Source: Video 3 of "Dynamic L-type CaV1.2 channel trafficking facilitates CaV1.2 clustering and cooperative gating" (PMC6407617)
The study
The authors express fluorescently tagged CaV1.2 channels in tsA-201 cells (a human embryonic kidney-derived line) and use live spinning-disk confocal and TIRF imaging, with drugs that depolymerise microtubules or actin, to ask how the channel is distributed and trafficked in the cell and whether this bears on channel clustering and gating.

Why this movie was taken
It is part of the basic description of the channel inside the cell, in a vehicle-treated cell (no cytoskeletal drug). The cell was transfected with the pore-forming CaV1.2 subunit fused to monomeric tag-RFP (red), plus untagged β3 and α2δ accessory subunits. There is a single red panel and no membrane dye. It is a 4D spinning-disk recording (z steps of 0.5 µm, 100× objective, room temperature); how the z planes were combined for display is not stated for this movie. The printed clock runs from 0 to 199 s over 200 frames, about 1 s per frame. Scale bar 10 µm.

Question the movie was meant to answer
How is CaV1.2-RFP fluorescence distributed within the cell, and what, if anything, does it do over time without drug treatment?

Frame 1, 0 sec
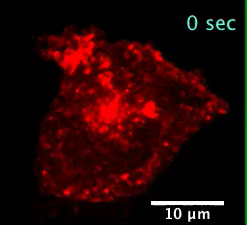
This tsA-201 cell, which probably has few L-type channels of its own, is building and distributing an overexpressed one. In other work, the CaV1.2 pore subunit is made in the ER, where β subunits promote its export and protect it from degradation (PMC8197997). α2δ further increases surface expression, and vesicles carry channel to and from the plasma membrane, partly along microtubules. Only the pore subunit is tagged here, so the RFP reports where that protein is, not whether it is assembled with its partners or conducting calcium. With the cytoskeleton undrugged, the recording asks how stable these channel pools are over about three minutes.

At the outset, most of the channel signal is inside the cell. It concentrates in a large central mass with a compact neighbour, in another irregular mass at one protruding corner, and in many puncta between them and out to the margin. A dim, mottled signal fills much of the remaining cytoplasm; it could be ER, but also crowded small vesicles, since in another cell of this study the channel showed mainly as discrete bodies that poorly matched an ER marker. The central mass is perhaps an endosomal recycling store: in another cell of the study a similar mass took up a surface-membrane dye within minutes, and in atrial HL-1 cells endogenous CaV1.2 lies in Rab11a recycling endosomes rather than lysosomes (PMC6135870). Golgi or aggregated channel remains possible here. The edge is patchy, and without a membrane dye, surface clusters cannot be separated from vesicles just beneath. One frame cannot show which pools move.

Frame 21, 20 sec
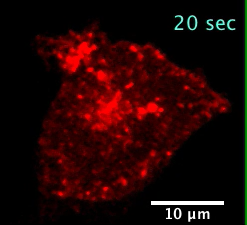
The cell keeps its large channel stores in place while the smaller carriers and the edges of those stores rearrange within seconds. The outline barely shifts, so the puncta are moving inside the cell rather than being carried by it. Between the corner and central masses, two CaV1.2-RFP bodies give way by about 10 s to one compact body, which is still there at 20 s. They may have fused, or simply crowded together or overlapped in depth.

The compact neighbour of the central mass keeps changing shape and by 17-20 s extends a lobe toward that mass. This makes a rigid protein aggregate less likely and fits a cluster of membrane compartments, probably endosomal or Golgi-derived, though vesicles arriving and pieces separating would look alike here. The central mass dims together with the rest of the cell, by roughly a tenth, and keeps about the same share of the channel signal, so bleaching explains its fading better than dispersal; its brightest parts are clipped at first, so a small loss could be hidden. Within its haze a bar of channel about 4 µm long stands out by 8 s, as expected if part of the store is membrane lined up along one axis. Many puncta shift only slightly, suggesting tethering or confined motion, with motor-driven runs still possible. Nothing here shows delivery to the plasma membrane.

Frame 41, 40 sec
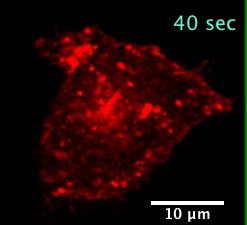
The cell now appears to split one of its channel compartments and send part of it away. The compact CaV1.2-RFP body that formed between the corner and central masses divides by about 23 s. The smaller piece moves about 2 µm over the next 10 s, at roughly 0.2 µm/s, running along the nearby cell edge about 4 µm inside it rather than out toward it. It then stops while the parent dims and loosens. A directed run followed by a halt suggests motor transport and then tethering, though an overlapping carrier could simply have separated. Because the piece gains almost no ground toward the membrane, the run looks like movement between internal sites, not delivery.

The central mass keeps a bar-shaped core within a haze, so it is not dispersing. Its neighbour absorbs or overlaps the lobe, becomes compact, then turns and elongates. The corner mass resolves into separate bodies, as expected of clustered compartments.

From about 22-24 s, a stub along the edge near the opposite tip grows into a thin, filopodium-like process, about 2-3 µm long by 40 s. From about 36 s a very faint veil of channel signal fills the angle between it and the tip, so the process is probably the stiff rim of a thin sheet of membrane. Such thin protrusions usually lack ER, so their CaV1.2-RFP signal hints at a surface pool, but does not show insertion.

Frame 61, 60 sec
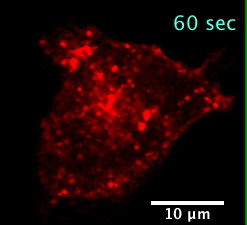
The cell continues to remodel its channel compartments while keeping them in the same neighbourhoods. The compact neighbour of the central mass first meets its small satellite, rounds up by about 50 s, then resolves by 53 s into two CaV1.2-RFP bodies. They are farthest apart, about 2.2 µm, at 56 s, and by 60 s are already drawing together at under 1.8 µm, while the upper one touches the satellite again. Parting followed so quickly by return favours docked organelles, or one compartment with mobile lobes, over a completed fission; either fits endosomal or Golgi-derived membrane.

The central mass keeps its core but now shows thin arms at both ends. These may be tubules or vesicles lined up on microtubules, although the tracks are unlabelled. Between it and the corner mass, the piece that ran off after 23 s drifts back about 1.3 µm toward its parent body and then pauses, so its outward run was not a one-way departure.

The process near the opposite tip lengthens to about 4 µm with CaV1.2-RFP along it, and the veil beside it nearly triples in signal. Actin-driven protrusion probably carries channel-bearing membrane outward, but growth alone does not show new channel insertion. The small puncta grouped in the adjacent tip need not be newly delivered, since similar puncta have stood there from the start.

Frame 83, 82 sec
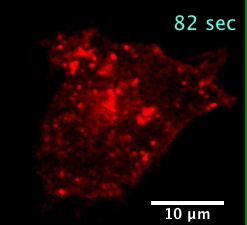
The cell keeps bringing channel compartments together and parting them without emptying its main stores. The two CaV1.2-RFP bodies beside the central mass close their gap, touch by about 67 s, form one elongated body by 72 s, and are bilobed again at 82 s. Reversible docking, or one compartment with mobile lobes, fits this cycle.

Near the corner mass, the punctum that split from the loose body at 23 s returns to it at 67-68 s. It stays against that body's outer end for about 12 s, then leaves at 80 s and covers about 2 µm toward the cell edge in 2 s. A step of roughly 1 µm/s after a long dock is a typical motor speed and too straight for drift, so the contact was probably a halt between runs; whether cargo was exchanged is unknown.

The central core changes its layout: the slanting bar gives way by about 76 s to a line turned some 40° from it, while a thin arm still leaves along the old direction. Branching and turning like this suit a dynamic membrane network better than an aggregate.

At the opposite tip, the faint veil between the process and the tip fills in, its signal rising more than fourfold from 60 to 84 s until process and veil form one channel-bearing sheet. This suggests actin-driven spreading that the membrane follows, though thickening of the sheet would also raise the signal.

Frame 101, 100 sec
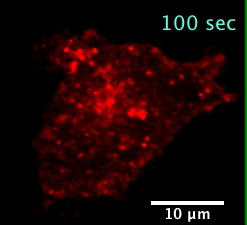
The cell continues to regroup its channel compartments around stable stores, and one carrier now joins a store's edge. The punctum that left the loose body near the corner mass goes about 1 µm further toward the cell edge, pauses from 84 to 86 s roughly 1.4 µm inside it, then turns sharply and runs about 2 µm along the edge at 0.4 µm/s to the corner mass, where it stays from 91 to 100 s. Run, pause, turn and arrest fit motor transport with a switch of track, perhaps between microtubules or onto cortical actin, followed by docking; fusion is unresolved. It comes near the membrane yet leaves again with its signal largely intact, so this visit looks like passage and not delivery. The body it left spreads and dims, through dispersal or a shift in depth.

The pair beside the central mass rounds up, separates into two lobes and turns, yet moves together about 1 µm toward that mass. Shared movement supports tethered or connected compartments.

The core of the central mass breaks into several CaV1.2-RFP foci within the same haze, as expected if it was clustered membrane rather than one body.

The sheet near the opposite tip stops spreading and draws back slightly, while signal strengthens at its tips, perhaps because membrane folds or gathers there.

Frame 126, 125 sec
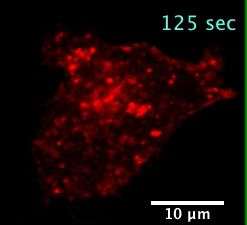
The cell rearranges its central channel store into a line, so the core's breakup by 100 s was reversible. Its CaV1.2-RFP foci gather by 112 s into a streak 4-5 µm long, which persists, though fainter, to 125 s. It lies about 10-20° away from the bar of the first minute, so the line has re-formed near that axis and not exactly on it. Tubules or carriers aligned on microtubules would look like this, as would a Golgi ribbon seen edge-on. One focus comes to stand about 1 µm off the mass and then barely moves, suggesting tethering.

The pair beside the mass rounds up by 108 s, separates by 121 s, then regroups as an irregular cluster of smaller lobes. Several compartments docking reversibly now seem likelier than one deformable body.

Toward the nearby long edge, separate puncta give way between 121 and 125 s to one brighter, elongated body, through clustering, fusion or overlap in depth.

At the opposite tip, a cleft opens by about 106-110 s between the upper sheet and the lower tip. The upper sheet gains channel signal while the rest of the cell fades, and pushes a faint new veil from its outer end, so protrusion has shifted rather than stopped. Two puncta lie about 1 µm closer to the lower tip, where signal has broadened. Channel-bearing compartments may be gathering there, but surface delivery remains unproven.

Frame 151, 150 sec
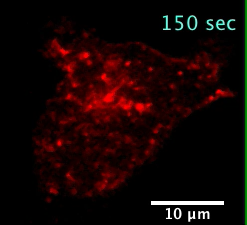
The cell draws its central channel store back into a compact body while part of the neighbouring cluster closes on it. The CaV1.2-RFP streak, beaded at times, holds until about 138 s, then becomes a wedge-shaped core with a thin, straight arm, as expected if membrane tubules or carriers lie along unlabelled microtubules. The neighbour compacts, separates into two main bodies by 146 s, and by 150 s the nearer one is linked to the core by channel-bearing foci. This suggests docking or exchange between stores, although overlap in depth could look the same.

The elongated body toward the long edge nears the margin by 129 s and comes apart by 131 s into two puncta about 1.5 µm apart, which favours clustering over fusion. One stays put. The other, less than 1 µm from the margin, probably runs back past it and along the edge from 132 to 135 s, nearly 4 µm at more than 1 µm/s, which would be motor transport beneath the membrane; at one view per second, a second carrier could be mistaken for it.

The corner mass loosens, and an elongated body appears nearer its outer edge by 150 s. At the opposite tip, the upper sheet loses almost half its signal but stays visible with its faint outer veil, so it has thinned or moved out of focus more than retracted. Nearby puncta give way to beads along the lower margin. They may be at the membrane or just beneath it.

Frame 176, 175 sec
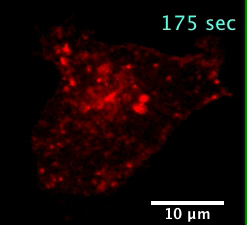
The cell undoes the apparent link between its two inner channel stores. The connecting CaV1.2-RFP foci are gone by 154 s, leaving two compact bodies beside the core, so the contact I read as possible docking or exchange was at most transient. Those bodies draw together by 158 s, become a lobed cluster by 162 s, then turn roughly a quarter-turn and resolve by 175 s into two touching bodies. The pair ends with the nearer body about 2 µm farther from the core. Turning while staying together suggests tethered compartments pulled unevenly, probably by motors, though lobes remixing could mimic rotation.

The core keeps its thin arm to about 163 s, shortens to a stubby body around 168-170 s, then draws out again into a line over 4 µm long by 175 s. Repeated extension along much the same axis fits membrane drawn along a lasting track, possibly microtubules.

The corner mass resolves into separate puncta. Signal along the lower margin of the opposite tip peaks near 154-160 s and has dropped sharply by 166 s, through departure, retraction or defocus, which argues against steady accumulation there.

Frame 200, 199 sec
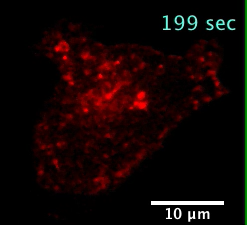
The cell ends the recording with its channel stores in the same neighbourhoods, still remodelling locally. The core keeps the line it had re-formed, and CaV1.2-RFP lies along a straight line 5-6 µm long at 179-190 s, becomes beaded, then shortens to a bright focus with an arm by 199 s. The line holds its direction to within about 10°, which strengthens the case for membrane on a lasting track, still unlabelled. The neighbouring pair stops turning and stays together while its lower body sends a lobe toward the core by 191 s, consistent with tethered compartments.

Bodies in the corner mass gather by 195 s, then form a ring about 2 µm across at 197-199 s. This could be a swollen endosome carrying channel in its limiting membrane, or merely puncta arranged in a circle.

At the opposite tip, the marginal band breaks into puncta, and the upper sheet, dimmer since about 140 s, is still present, so its fading was not a withdrawal. Overall, compartments continually change position and partners locally, but no surface delivery is demonstrated.

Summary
This tsA-201 cell keeps overexpressed CaV1.2-RFP mostly in internal stores that hold their neighbourhoods while their parts rearrange within seconds. At 0 s, the channel fills a central mass, a compact neighbour and a corner mass, with many puncta and a dim, mottled background. The central core is a bar from about 8 to 60 s, turns upright by 76-90 s, breaks into foci by 100 s, and from 112 s lies along a fairly constant line that repeatedly shortens and extends. The neighbouring bodies repeatedly touch, separate and turn without dispersing. One carrier splits from a body at 23 s, moves about 2 µm, drifts back, rejoins that body at 67-68 s, leaves at 80 s and reaches the corner mass by 91 s. Its runs go at 0.2-1 µm/s with pauses and a turn, compatible with motor transport; most puncta shift only slightly. The opposite tip sends out a thin process from about 22-24 s with a faint veil beside it, which fills into a channel-bearing sheet by 84 s and later shifts and fluctuates. Overall signal falls by about half, while the stores keep roughly similar shares of it, as expected from bleaching.

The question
Partly answered. CaV1.2-RFP is mainly intracellular and uneven: large stores, scattered puncta, a dim mottled background and a patchy margin (0 s). Without drug, the stores stay in place but reorganise continually, and puncta move mostly locally with occasional directed runs, including out to the edge zone and away again; 40, 82, 100, 150 and 199 s show this best. The movie does not identify the compartments, separate surface clusters from vesicles beneath the membrane, or show insertion or internalisation. Defocus, overlap in depth and unstated z display limit claims of fusion and fission. It is one overexpressing cell, with no drug comparison of its own. In a companion recording of a nocodazole-treated cell the channel pattern changes more slowly (pattern correlation after 40 s about 0.56, against 0.27 here), which fits a role for microtubules but compares only two cells. Nothing here bears on gating.

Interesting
1. The central store repeatedly forms a line along nearly the same axis after 112 s (112-125, 150, 175-190, 199 s), 10-20° from the earlier bar (8-60 s) and after a nearly upright phase (76-90 s). Membrane may be drawn along lasting microtubule tracks that slowly turn, or a Golgi ribbon may be turning through the focal plane. In a companion cell a similar mass took up surface-membrane dye within minutes, which favours endosomal membrane. Recurrence: fairly sure; cause: unsure. Test with labelled tubulin, Golgi and Rab11 markers, and nocodazole.

2. Channel-bearing bodies meet and part without obvious loss of identity: the pair beside the core (56, 72, 100, 150, 199 s) and the carrier that leaves, rejoins and leaves its parent body (23, 68, 80 s). They could be tethered endosomes or lysosomes making transient contacts. Moderately sure of contact, unsure of exchange. Test with Rab5, Rab7, Rab11 and LAMP1 markers, and by photoactivating channel in one body and watching for transfer.

3. Channel appears in a new protrusion (24-40 s) and the sheet it forms (60-120 s). Spreading membrane may carry surface channel, or vesicles may enter. Sure of protrusion, unsure of surface channel. Test with an extracellular epitope tag, membrane dye and an actin reporter, using TIRF.

